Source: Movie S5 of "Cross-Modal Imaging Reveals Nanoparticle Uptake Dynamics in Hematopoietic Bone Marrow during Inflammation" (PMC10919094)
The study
The authors inject fluorescent cross-linked iron oxide nanoparticles (CLIO-AF647, about 77 nm) intravenously into mice with different degrees of inflammation, and follow them by MRI, fluorescence imaging and microscopy. The groups are healthy controls, mice given lipopolysaccharide (LPS) in a thigh muscle, and diabetic mice given the same LPS.

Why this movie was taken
It belongs to a set of live confocal movies of the calvaria (skull marrow), one per group at 10 min and at 2 days after nanoparticle injection. This one is the LPS group at 2 days; LPS was given 1 day before and 1 day after the particles. Green: GFP in Cx3cr1-GFP/+ monocytes/macrophages. Red: CD31 antibody, blood vessels. White: CLIO-AF647. Single panel, 35 frames. The printed clock runs from 00:00 to 04:49, probably min:s (about 8.5 s per frame), but the methods state 1.89 frames per second, so the timing is uncertain. Scale bar 50 µm.

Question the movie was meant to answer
Where are the nanoparticles relative to vessels and GFP cells, and do they move?

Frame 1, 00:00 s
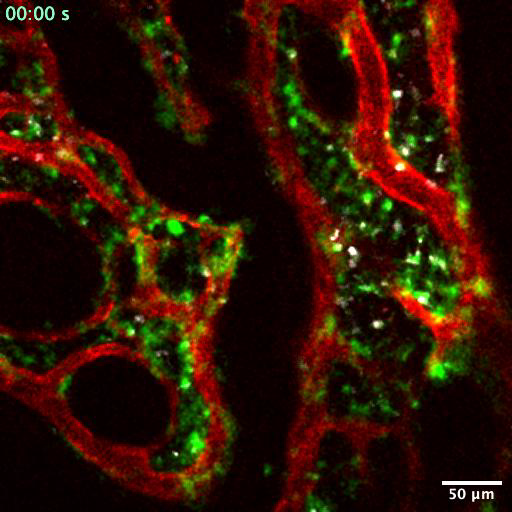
Skull marrow fills cavities in bone, where a network of wide, thin-walled vessels, mostly sinusoids, runs among blood-forming cells; the unlabelled voids are probably bone, though fat could account for some. Monocytes mature here and leave through the sinusoid walls, while resident macrophages stay and engulf debris and particles. In other work, LPS increases myeloid cell production and drives monocytes out into the blood. Dextran-coated iron oxide particles are typically cleared from blood by phagocytes, so at 2 days the question is who holds them and whether the holders move.

CD31 outlines branching vessels, mostly 20–30 µm wide with a few wider, and Cx3cr1-GFP cells crowd the marrow between them, some rounded and some pressed along vessel walls. CLIO is already mostly outside the vessels, as bright clumps in the marrow space, densest in the broad pocket between the large vessels. No lumen is filled with it, which fits particles having left circulation, though roughly a fifth of the clumps lie on or against a vessel. Each visible spot must hold many 77 nm particles, probably packed in endosomes or lysosomes. About half clearly overlap GFP; others do not, and may sit in GFP-low macrophages, neutrophils or endothelium. Several look hooked or striped while neighbours at the same level stay round, so they may be loaded compartments in elongated cells.

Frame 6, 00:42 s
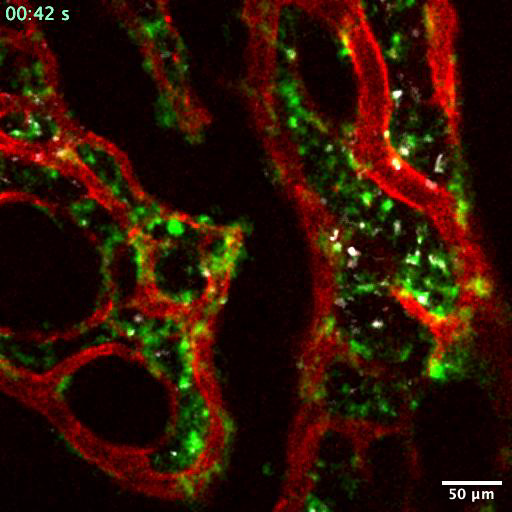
A CLIO-loaded, GFP-positive cell crawls along the wall of the large vessel at its bend, while the other carriers stay anchored. The body moves in small, even steps, about 6 µm in 42 s, and keeps both its GFP and its CLIO, as expected of one loaded monocyte adhering to endothelium. As it moves off, it uncovers a compact CLIO spot with little GFP that stays fixed in the vessel outline. A change of focus would not carry one body steadily along the wall while this neighbour holds its place.

By the printed clock the cell makes about 9 µm/min. Patrolling monocytes crawl at about 9–19 µm/min in microvessels elsewhere (PMC5742122), whereas the other stated frame rate would imply roughly 140 µm/min, too fast for crawling; the behaviour therefore favours the clock. One plane cannot show whether the cell is on the blood side or just outside the endothelium.

Nearly every other clump keeps its place among the GFP cells once slow drift of the whole field is allowed for. The hooked and striped clumps repeat their shapes, which supports loaded compartments in elongated, stationary cells.

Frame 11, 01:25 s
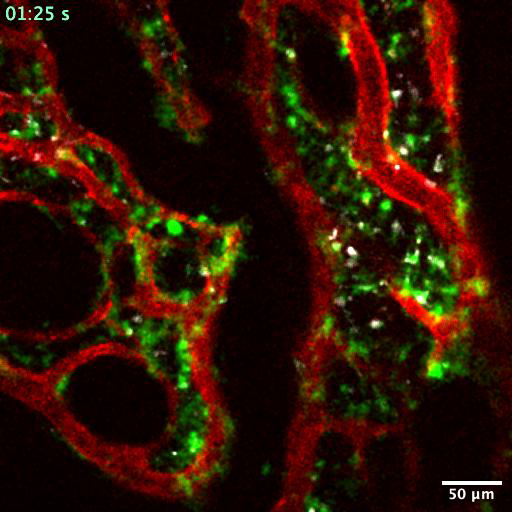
The loaded monocyte at the bend of the large vessel keeps crawling away from the fixed CLIO spot, then begins to fade. It covers about 5 µm more between 00:42 and 01:25, so its path since the start is about 11 µm at a nearly constant 8 µm/min. The two bodies, first merged and then side by side, now have a clear gap between them, with the moving one against the wall and the fixed one just inside the vessel outline.

From about 01:16 the crawler dims. By 01:25 its CLIO has fallen to about half while its GFP has fallen less, and neighbouring clumps stay bright, which argues against bleaching or a focus change across the whole field. The cell is probably carrying its cargo above or below the optical plane as it follows the curve of the wall, or crossing the wall; rapid breakdown of the particles is unlikely.

The remaining spot must be anchored, perhaps in endothelium or in a GFP-low phagocyte adhering to it, because flow would have swept free particles away. One plane cannot show whether it lies within the wall or the lumen. The carriers in the marrow pocket also stay in place.

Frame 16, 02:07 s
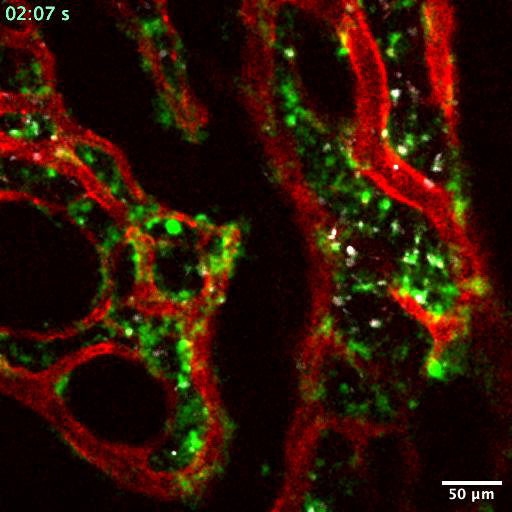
Single cells now pass through both vessels, while most CLIO carriers remain anchored in the marrow. The crawler at the bend finishes fading and is gone by 01:42. At 01:50 a compact body carrying both CLIO and GFP lies inside the wall of the large vessel, past the bend in the direction the crawler was heading. At 01:59 a similar body is about 80 µm farther along, and by 02:07 it has moved only about 8 µm more. If this is one cell, it was carried at about 9 µm/s and then slowed, probably a loaded monocyte alternating between drifting and gripping the endothelium. It could even be the crawler released into flow, but its earlier fading leaves that a guess.

In the neighbouring cavity, a GFP body without clear CLIO moves round the large lower void from 01:42 to 01:59, first about 38 µm and then about 15 µm. Red cells in calvarial sinusoids travel at 0.1–0.3 mm/s in other work (PMC7156750), so cells that can be followed from frame to frame here are probably rolling or repeatedly held up.

The compact spot inside the bend stays fixed, so its tether holds.

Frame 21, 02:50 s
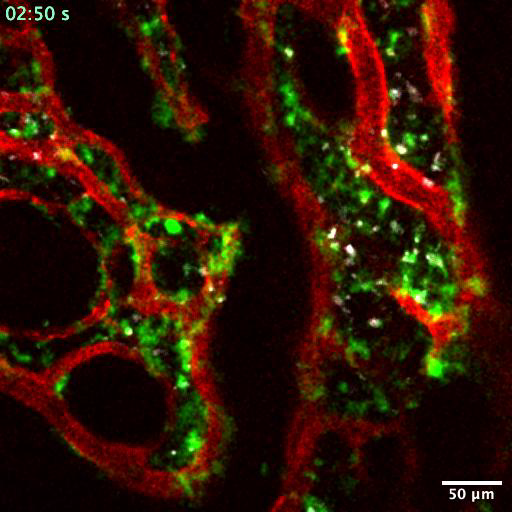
Traffic continues in the large vessel while the CLIO depots stay put. At clock 02:33 a GFP-positive body with a smaller CLIO signal appears well before the bend, beyond the second wall-attached depot. By 02:41 a similar body sits at the wall opposite the fixed CLIO spot, about 63 µm on, and at 02:50 one lies about 10 µm farther along that wall. All three carry a similar, modest amount of CLIO, more than equally bright GFP cells seen in the neighbouring vessel, so this is probably one lightly loaded monocyte. It drops from about 7 to 1 µm/s by the printed clock, as a cell rolling and then catching on endothelium would, although different cells entering the plane remain possible.

The body moves toward the bend, in the same sense as the crawler and the earlier loaded body. This suggests that blood runs from the limb holding the second depot, round the bend and into the other limb.

That second depot and the spot at the bend hold their positions as the cell passes. The marrow carriers likewise stay anchored.

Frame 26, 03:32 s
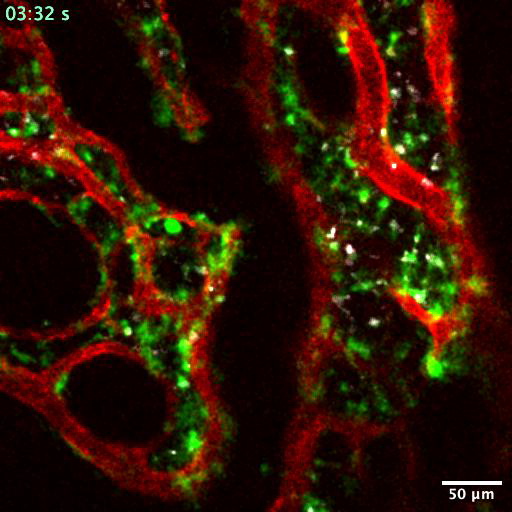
A CLIO-loaded body travels through the vessels of the neighbouring marrow cavity and slows at the wall. At clock 03:07 a cluster of CLIO appears in the vessel beside the small ring of marrow. By 03:15 it is gone, and a compact CLIO-bright body sits about 40 µm farther along. That body then shifts only about 4 µm and 3 µm per frame through 03:32, passing the GFP cells that line the wall.

If this is one carrier, it dropped from roughly 5 to 0.4 µm/s by the printed clock, as a leukocyte braking on endothelial adhesion molecules might. Much of the GFP at the body comes from these stationary cells; once they are discounted, its own GFP is weak at both sites. That is compatible with one carrier, but makes a neutrophil, a GFP-low monocyte or a particle aggregate as plausible as a GFP-bright monocyte. Overlap in one plane also cannot prove uptake, nor whether the body is inside the blood stream or in the wall.

The marrow depots and the fixed spot inside the large vessel's bend hold still, so mobile carriers are a small minority here.

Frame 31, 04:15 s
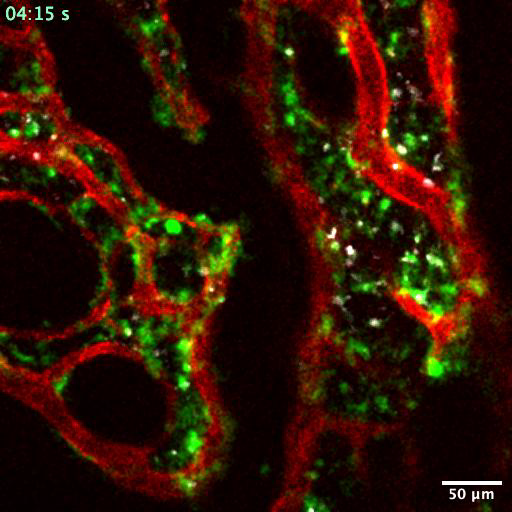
The CLIO body in the neighbouring cavity lets go and is carried on, and a second loaded body passes through the large vessel. The first creeps past the GFP-lined wall in lengthening steps of about 5, 8 and 10 µm up to 03:58. At 04:06 a dimmer body lies about 57 µm farther along the same vessel, and at 04:15 one is about 53 µm beyond that, where the vessel turns beneath the large lower void. The order fits one carrier released from a sticky stretch of wall into faster movement at about 6 µm/s, although its changing brightness leaves room for more than one.

In the large vessel at 04:06, a compact body about 7 µm long with strong CLIO and weak GFP lies in the lumen near the bend, clear of both side walls; it is absent in the frames on either side. It fits a flowing loaded leukocyte better than a wall-bound cell dipping into the plane. It may have been loaded in marrow or have taken up particles while circulating.

GFP bodies without clear CLIO also creep 10–13 µm per frame along this vessel, toward the bend at 03:49–03:58 and past it at 04:06–04:15, so movement there keeps its earlier direction. The two fixed CLIO spots do not shift.

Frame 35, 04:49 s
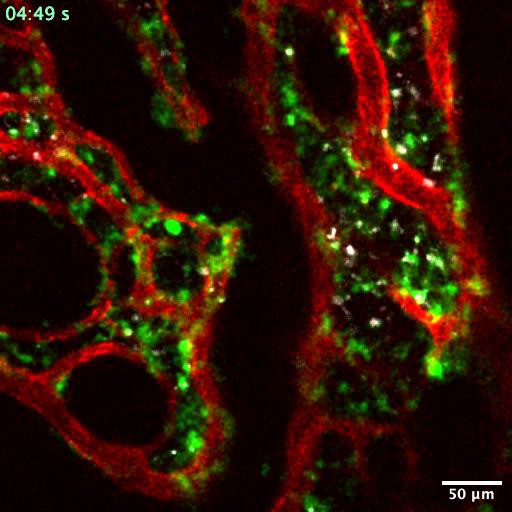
A CLIO carrier probably completes a long trip round the large lower void of the neighbouring cavity and then stops. At 04:23 a compact CLIO-bright body lies about 80 µm on from its place at 04:15, and at 04:32 a similar one is about 57 µm farther along the same vessel. It shifts only about 3 µm by 04:40 and is gone by 04:49. Read with the sightings since 03:07, this fits one body covering roughly 300 µm in a single direction, by turns held and swept along. The GFP bodies seen earlier from 01:42 to 01:59 went the same way. Its own GFP stays too weak to call it a monocyte; a neutrophil or a particle aggregate is possible.

In the large vessel, a GFP-positive body about 8 µm long, with no clear CLIO, appears at 04:32 near the fixed spot. By 04:40 it has left that place, while GFP bodies lie at and beyond the bend, so it may have moved on in the usual direction. Another GFP body, past the bend, creeps only about 4 µm between 04:23 and 04:32. Not all mobile GFP cells are therefore visibly loaded.

The marrow depots and both wall-attached spots end in place: at 2 days most visible CLIO is anchored outside the lumen, with a small mobile fraction.

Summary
In calvarial marrow, sinusoids carry blood past tissue where monocytes form and phagocytes hold engulfed material. Two days after injection, and about one day after the second LPS dose, most visible CLIO has left the blood and sits as bright clumps among Cx3cr1-GFP cells, probably in endosomes or lysosomes. These depots keep their places to within about 2 µm from 00:00 to 04:49, so their carriers are anchored on this timescale.

A small fraction moves with cells. A CLIO-loaded, GFP-positive cell crawls about 12 µm along the wall at the large vessel's bend between 00:00 and 01:33, at about 8 µm/min, then fades from the plane. Faster bodies carrying CLIO and GFP follow in the same direction at 01:50–02:07 and 02:33–02:50, with a strongly loaded one at 04:06. In the neighbouring cavity, a CLIO body with weak GFP can be followed from 03:07 to 04:40 along roughly 300 µm of vessel, slowing twice. GFP bodies without clear CLIO also pass.

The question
The movie answers location well: 00:00, 01:25, 02:50, 03:32 and 04:49 show most CLIO outside vessels, about half of the clumps clearly overlapping GFP, and about a fifth on or against vessel walls. One optical plane cannot prove uptake or separate wall from lumen.

On movement, nearly all depots stay put, but a minority of carriers does move. The crawl at 00:00–01:33 is the best-supported single track, and 03:07–04:40 the longest probable one. Each vessel shows one main direction, so flow direction can be inferred, though not confirmed. Crawling at 8 µm/min suits the printed clock; the other rate would make it about 16-fold faster. The two agree if each shown frame stands for sixteen scans. Origin is unknown, and slow migration over hours is not excluded. The presumed healthy 2-day movie shows fewer passing CLIO bodies, but with dimmer labels and one field, so an LPS effect is not shown.

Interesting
1. A loaded GFP-positive cell crawls on the vessel wall at about 8 µm/min, close to the 9–19 µm/min of patrolling monocytes in microvessels (PMC5742122). Patrolling monocytes may carry particles along marrow endothelium. Movement is well supported and the subset is not. Ly6C labelling with LFA-1 blockade would test it.

2. Loaded bodies alternate between halts and runs of 5–9 µm/s (01:50–02:07, 03:07–04:40), far below the 0.1–0.3 mm/s of red cells in calvarial sinusoids (PMC7156750). Leukocytes carrying particles may be rolling and catching on inflamed endothelium. Confidence is moderate for repeated slowing, low for cell type. Faster imaging with a plasma dye and Ly6G/Ly6C labels, with and without VCAM-1 or selectin blockade, would test it.

3. Two CLIO spots in the large vessel, at the bend and in the limb before it, show little GFP and stay fixed while cells pass. Sinusoidal endothelium itself, or GFP-low phagocytes adhering to it, may store particles. Attachment is fairly certain and the holder is not. Z-stacks with endothelial, macrophage and LAMP1 staining, or electron microscopy, would identify it.

